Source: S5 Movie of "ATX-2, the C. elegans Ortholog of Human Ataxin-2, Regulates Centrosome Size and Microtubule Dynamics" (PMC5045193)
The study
The authors reduce ATX-2, the worm ortholog of human Ataxin-2, by feeding RNAi or with a temperature-sensitive mutant, and examine centrosomes, microtubules and cell division in early embryos.

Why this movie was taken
To follow ZYG-1, a kinase required for centriole duplication, in a living embryo over time rather than at one fixed stage. The embryo expresses GFP fused to a C-terminal part of ZYG-1 (amino acids 217-706), which lacks most of the kinase domain but keeps the region sufficient for targeting to centrosomes. GFP is shown in grey; there is no DNA or microtubule marker. The frames shown have a single panel labelled atx-2(RNAi), with no control beside it. Spinning disk confocal time-lapse, 1 min per frame, 10 frames; the printed clock runs from -06:00 to +03:00 min, with 0 at first metaphase. Scale bar 5 µm.

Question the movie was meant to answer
Where is the GFP-ZYG-1 fragment during the first cell cycle when ATX-2 is reduced, and how does its signal behave over time?

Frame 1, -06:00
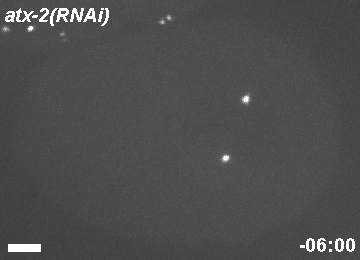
The one-cell C. elegans embryo gets its only centrioles from the sperm. The sperm's two centrioles separate, each forms a centrosome and nucleates microtubules, and the two centrosomes become the poles of the first spindle. The kinase ZYG-1 acts at the mother centriole and, from other work, helps bring in SAS-5 and SAS-6 so that one daughter forms per mother. This GFP fragment lacks most of the kinase domain, so it reports how much ZYG-1 targeting region docks at centrosomes, not kinase activity or duplication itself. The experiment asks where that fragment sits, and whether its level rises or falls toward and through mitosis, when ATX-2 is depleted.

Six minutes before metaphase, the fragment is already concentrated at two compact foci well above the faint cytoplasmic signal, so docking still occurs under atx-2(RNAi). The two pronuclei appear to have met: two faint shadows that exclude the cytoplasmic signal touch end to end, and the centrosomes, about 9.5 µm apart, lie at either side of the seam between them. This meeting point is about 70% along the embryo. Wild-type pronuclei meet in the posterior half, so posterior is probably on that side, although no DNA marker confirms it. Each focus is too small to resolve mother from daughter centriole. The dimmer foci outside this cell, some paired, probably belong to a neighbouring embryo. Without a control, this frame cannot show whether the level is abnormal.

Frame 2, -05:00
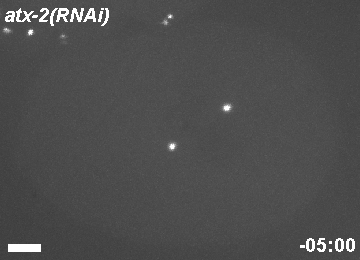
The centrosome pair is centring and rotating onto the long axis together with the joined pronuclei, which sets up the first spindle. In one minute its midpoint moves about 5.5 µm toward the embryo's middle and its axis turns by roughly 35°. The paired pronuclear shadows, where the cytoplasmic signal is excluded, move and turn with it, and the centrosomes stay beside the seam between them. Spacing stays near 10 µm, so the complex moves as a unit. The leading centrosome travels about 8 µm and its partner about 3 µm, which supports the earlier guess that the pair started posterior.

In wild-type embryos, dynein pulls on astral microtubules to drive this step. Enough of that machinery probably works here under atx-2(RNAi), although one embryo without a control cannot exclude weaker or slower movement.

The ZYG-1 fragment travels with both centrosomes as compact foci of similar brightness, so it stays docked throughout. Its level shows no clear change, but a modest change could be hidden because the brightest parts of the foci are saturated.

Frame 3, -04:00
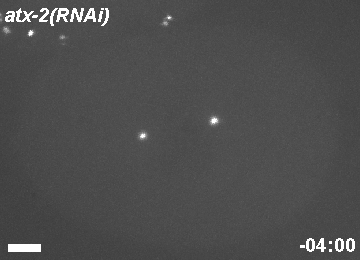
The centrosome pair is completing its centring and rotation, so the future spindle axis now lies close to the embryo's long axis. The pair turns another 23° or so, leaving it about 12° off that axis. Its midpoint moves roughly 3 µm and reaches near mid-embryo. Both movements are smaller than in the previous minute, as expected if pulling forces on the two asters are coming into balance, although the forces themselves are not visible here.

The leading, probably anterior, centrosome moves about 5 µm and its partner about 3 µm, and their spacing grows from about 10 to 11 µm. This could be early pole separation, or a tilted pair flattening into the focal plane.

The ZYG-1 fragment remains docked at both centrosomes as single compact foci, with no clear gain or loss. Under atx-2(RNAi), targeting therefore persists through centration as the cell approaches mitosis, but near-saturated foci still limit any claim about its level.

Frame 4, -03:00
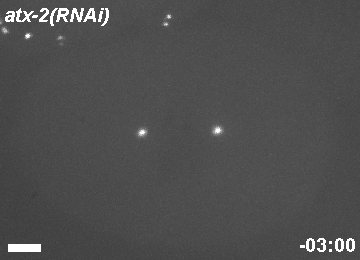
Centration and rotation are essentially finished, and the centrosome pair now lies within about 2° of the embryo's long axis. The midpoint shifts only about 0.5 µm, against about 3 µm in the minute before. The two centrosomes move in opposite directions across the axis, by roughly 1.5 and 0.5 µm, so this last step is mostly a turn in place. Such settling fits the idea that pulling on the two asters is approaching balance. The pair has therefore reached a normal-looking axis under atx-2(RNAi) before metaphase.

The joined pronuclei now lie between the two centrosomes, as a band that excludes the cytoplasmic signal and runs across the long axis. Nuclear barriers therefore still hold. Spacing barely changes, at about 11 µm, which does not support rapid pole separation as the reason for the earlier increase.

The ZYG-1 fragment stays docked at both centrosomes, and the signal around each core rises by about 40%. That is the first gain shared by both poles, and it fits fragment gathering as the centrosomes mature toward mitosis. A small focus shift could contribute, and one minute is not enough to call a lasting rise.

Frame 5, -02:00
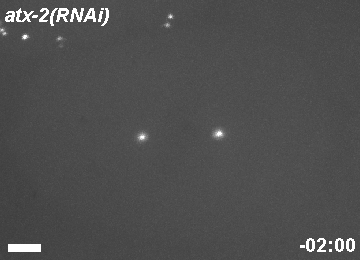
The centrosome pair now holds a nearly steady position along the embryo's long axis, as expected after centration and before metaphase. Both centrosomes drift the same way across the axis, by about 0.7 and 0.5 µm, while tilt stays within 3° and spacing only edges from about 11.4 to 11.6 µm. Pulling on the two asters is therefore probably near balance, and the poles have not begun to move apart. The nuclear band between them still excludes the cytoplasmic signal, but it has become narrower and shallower. The nuclear envelopes therefore still act as a barrier, perhaps beginning to leak.

The ZYG-1 fragment stays docked as one focus per centrosome, with a slightly wider halo again. A second small widening makes gradual recruitment, or spread into growing pericentriolar material, more plausible, but the cores are not clearly brighter and defocus remains possible.

In the probable neighbouring embryo, one focus now resolves into two about 0.6-0.7 µm apart. Comparable separation should thus be detectable here if it lay in the focal plane, so the centrioles within each pole are probably still close together.

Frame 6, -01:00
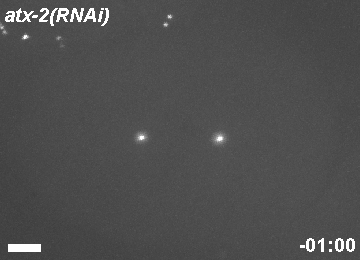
The pronuclear envelopes are breaking down: the band between the poles that excluded the cytoplasmic signal is almost gone, as cytoplasm mixes into the nuclear space. The embryo has therefore entered prometaphase about a minute before metaphase, and a spindle is probably assembling between the poles, unseen here.

The fragment is probably accumulating around both centrosomes as they mature for mitosis. The halo around each focus widens for a third successive minute, more at the probable posterior centrosome, while both cores stay bright. Defocus alone should dim the cores, so recruitment into growing pericentriolar material now looks more likely, although saturated cores weaken that test. Foci in the probable neighbouring embryo remain compact, which would fit a different cell-cycle stage, but they are dimmer and may differ in depth. Without a control, the gain cannot be attributed to ATX-2 loss.

The poles still hold their axis. The probable posterior centrosome shifts about 0.7 µm across the axis while its partner barely moves, swinging the pair by roughly 3° and leaving it nearly level. Spacing creeps from about 11.6 to 11.8 µm, so there is no clear pole separation. Each pole still shows one unresolved focus.

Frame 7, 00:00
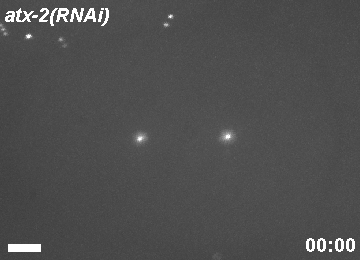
The first spindle is lengthening and beginning an asymmetric shift as the embryo reaches metaphase. The probable posterior centrosome moves about 1.3 µm outward while its partner moves only about 0.2 µm. Spacing therefore rises from about 11.8 to 13.2 µm, the largest one-minute gain so far, and the midpoint shifts about 0.5 µm toward the probable posterior. In wild-type embryos, stronger dynein-dependent cortical pulling on the posterior aster displaces the spindle from around metaphase, and spindles lengthen mildly for about 100 s before anaphase (PMC11376571). A similar imbalance probably acts here, and this gain need not mean anaphase, which cannot be timed without a chromosome marker.

The nuclear shadow between the poles has now disappeared, so envelope breakdown has made the nuclear space continuous with the cytoplasm.

The ZYG-1 fragment spreads into a wider halo at both poles, still wider at the posterior one. That supports association with growing pericentriolar material. The brightest cores shrink slightly at both poles and the total signal gains only a few percent, so outward redistribution or some defocus may contribute more than recruitment in this minute. Each pole still shows one unresolved focus, so centriole separation is not evident.

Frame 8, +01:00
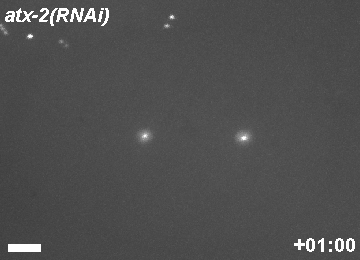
The spindle is now shifting as a whole toward the probable posterior while it lengthens. The probable posterior centrosome moves about 2.4 µm outward. Its partner follows the same way by about 0.7 µm, of which some 0.2 µm may be drift shared with the neighbouring foci. Spacing grows from about 13.2 to 15.0 µm and the midpoint shifts about 1.5 µm, which strengthens the case for stronger pulling on the posterior aster under atx-2(RNAi). Anaphase may have begun: in published control embryos it starts about two minutes after envelope breakdown, to judge from centriole-separation timing (PMC3722485), and the nuclear shadow here faded between two and one minutes before metaphase. A gain of about 1.8 µm in a minute could be late metaphase or early anaphase lengthening, and without a chromosome marker the two cannot be told apart.

The ZYG-1 fragment stays at both poles and its total signal rises by roughly 6-8% at each, with the gain mainly in the halo, so recruitment into pericentriolar material probably continues slowly. At the probable anterior pole the core weakens while its halo broadens, so redistribution outward, defocus or some loss from the centriole could also contribute. The posterior core stays bright in a slightly wider halo. Neither pole shows separated centrioles.

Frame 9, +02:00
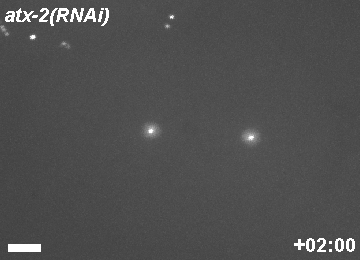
The spindle keeps shifting toward the probable posterior, but its lengthening nearly stops. Both poles travel about 1 µm that way, so the midpoint moves about 1 µm while spacing only edges from about 14.9 to 15.1 µm. Some neighbouring foci drift up to 0.4 µm the same way, so true displacement may be smaller. The probable anterior pole also swings about 0.8 µm across the axis, tilting the spindle by roughly 3°, perhaps from fluctuating cortical pulling. Wild-type anaphase spindles elongate quickly, so late anaphase onset or restrained elongation are both possible under atx-2(RNAi), as is some pole movement out of the focal plane.

The ZYG-1 fragment spreads into a broader, still round halo at both poles, about 2.4 to 2.8 µm, suggesting continued accumulation in pericentriolar material without disassembly yet. The anterior core is bright and compact again, so its earlier weakening was probably focus, not loss from the centriole. The posterior core looks slightly elongated, but two centrioles are not resolved.

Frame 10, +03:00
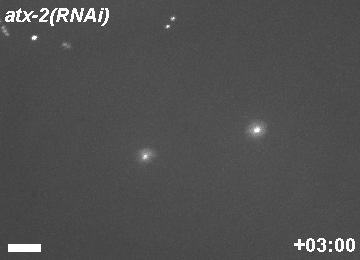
The spindle is now rocking and lengthening again, which fits anaphase, when cortical pulling on the asters becomes strong. The two poles swing in opposite directions across the axis: the probable anterior pole moves about 3.9 µm and its partner about 1.5 µm sideways and outward, turning the spindle by roughly 17°. Neighbouring foci drift only about 0.3 µm. Spacing rises from about 15.1 to 17.3 µm, the largest one-minute gain, so the earlier near-stop was a pause. The midpoint makes no clear further posterior shift. In wild type the posterior pole usually swings more, but one frame per minute undersamples such rocking, so the reversal may not be meaningful.

The ZYG-1 fragment stays at both poles, without general dispersal. Its posterior halo widens to about 3 µm around a bright, irregular core, while the anterior core dims and sits off-centre in a lopsided halo, perhaps from pulling on pericentriolar material, motion or defocus. Separate centrioles are still not resolved. The fragment thus persists through this period, but whether its level is abnormal needs a control.

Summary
The sperm-derived centrosomes organise microtubules and become the poles of the first spindle, while ZYG-1 acts at their centrioles to license duplication. Under atx-2(RNAi), the fragment already marks two compact foci about 9.5 µm apart at -06:00, at the seam of two pronuclei seen as signal-excluding shadows. By -03:00 centrosomes and pronuclei have moved together to mid-embryo and the pair has turned onto the long axis, so centration and rotation, which are dynein-dependent in wild type, still occur. From -02:00 to -01:00 the poles hold nearly still, about 11.7 µm apart, while the nuclear shadow collapses, marking envelope breakdown. From 00:00 to +02:00 the spindle lengthens to about 15 µm and shifts toward the probable posterior, as expected when that aster is pulled harder. By +03:00 it has turned about 17° and reached about 17 µm, which fits anaphase. Meanwhile a halo of fragment, faint before -03:00, widens around each core to about 3 µm at the probable posterior pole. This probably reflects spread into maturing pericentriolar material. No DNA or microtubule marker confirms the later stages.

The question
Largely answered for location and behaviour. The fragment sits at both centrosomes in every frame from -06:00 to +03:00, over faint cytoplasmic signal. It changes from compact foci at -06:00 and -04:00, through wider halos at -01:00, to broad halos around persistent cores at +01:00 and +03:00. Total signal roughly doubles at the posterior centrosome and rises about 1.7-fold at the anterior one by +02:00, before the anterior signal dips, perhaps from defocus. The gain is mainly halo; the cores are saturated, so the amounts are rough. Neighbouring foci do not brighten, so the gain is not a general imaging change. This movie has no control. In the study's S6 movie, the one control embryo has small, weak foci through most of mitosis, with only a faint halo near anaphase, while the atx-2 mutant beside it is about three to four times brighter from about -03:00 to +01:00, with broad halos like these. An abnormally high level is therefore likely here, but display settings differ between movies, embryo numbers are tiny, and neither kinase activity nor duplication is reported.

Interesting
1. The fragment seems to form two pools, a persistent centriolar core and a growing halo that is usually wider posteriorly. The halo may be fragment bound in pericentriolar material. A PCM-associated pool of this same fragment also rises 1.5-fold when the kinase CK2 is depleted (PMC5278433). Moderately sure; the asymmetry could be focus. Test with z-stacks, SPD-5 co-labelling, photobleaching of each pool and endogenously tagged ZYG-1, in control and atx-2(RNAi) embryos.

2. Spindle lengthening nearly stops from +01:00 to +02:00, then resumes, gaining about 2.3 µm from +01:00 to +03:00. Control spindles in the S1 and S6 movies gain about 6-7 µm over the same interval. Weak microtubules, altered cortical pulling or late anaphase are possible. Moderate confidence that elongation is slow, low for the pause, since poles may leave the focal plane. Test with histone and tubulin markers, faster imaging and spindle cutting.

3. Centriole pairs are not resolved within the poles by +03:00, when a pair in the probable neighbouring embryo is compact and has drifted from about 1.1 to 1.5 µm apart. Published controls separate about four minutes after envelope breakdown (PMC3722485), and in S6 the control shows pairs by +04:00, so this movie may simply end too early. The neighbour's compact foci also fit a halo linked to mitosis, with low to moderate confidence because depth and stage are unknown. Test by following staged cells into the next cycle.

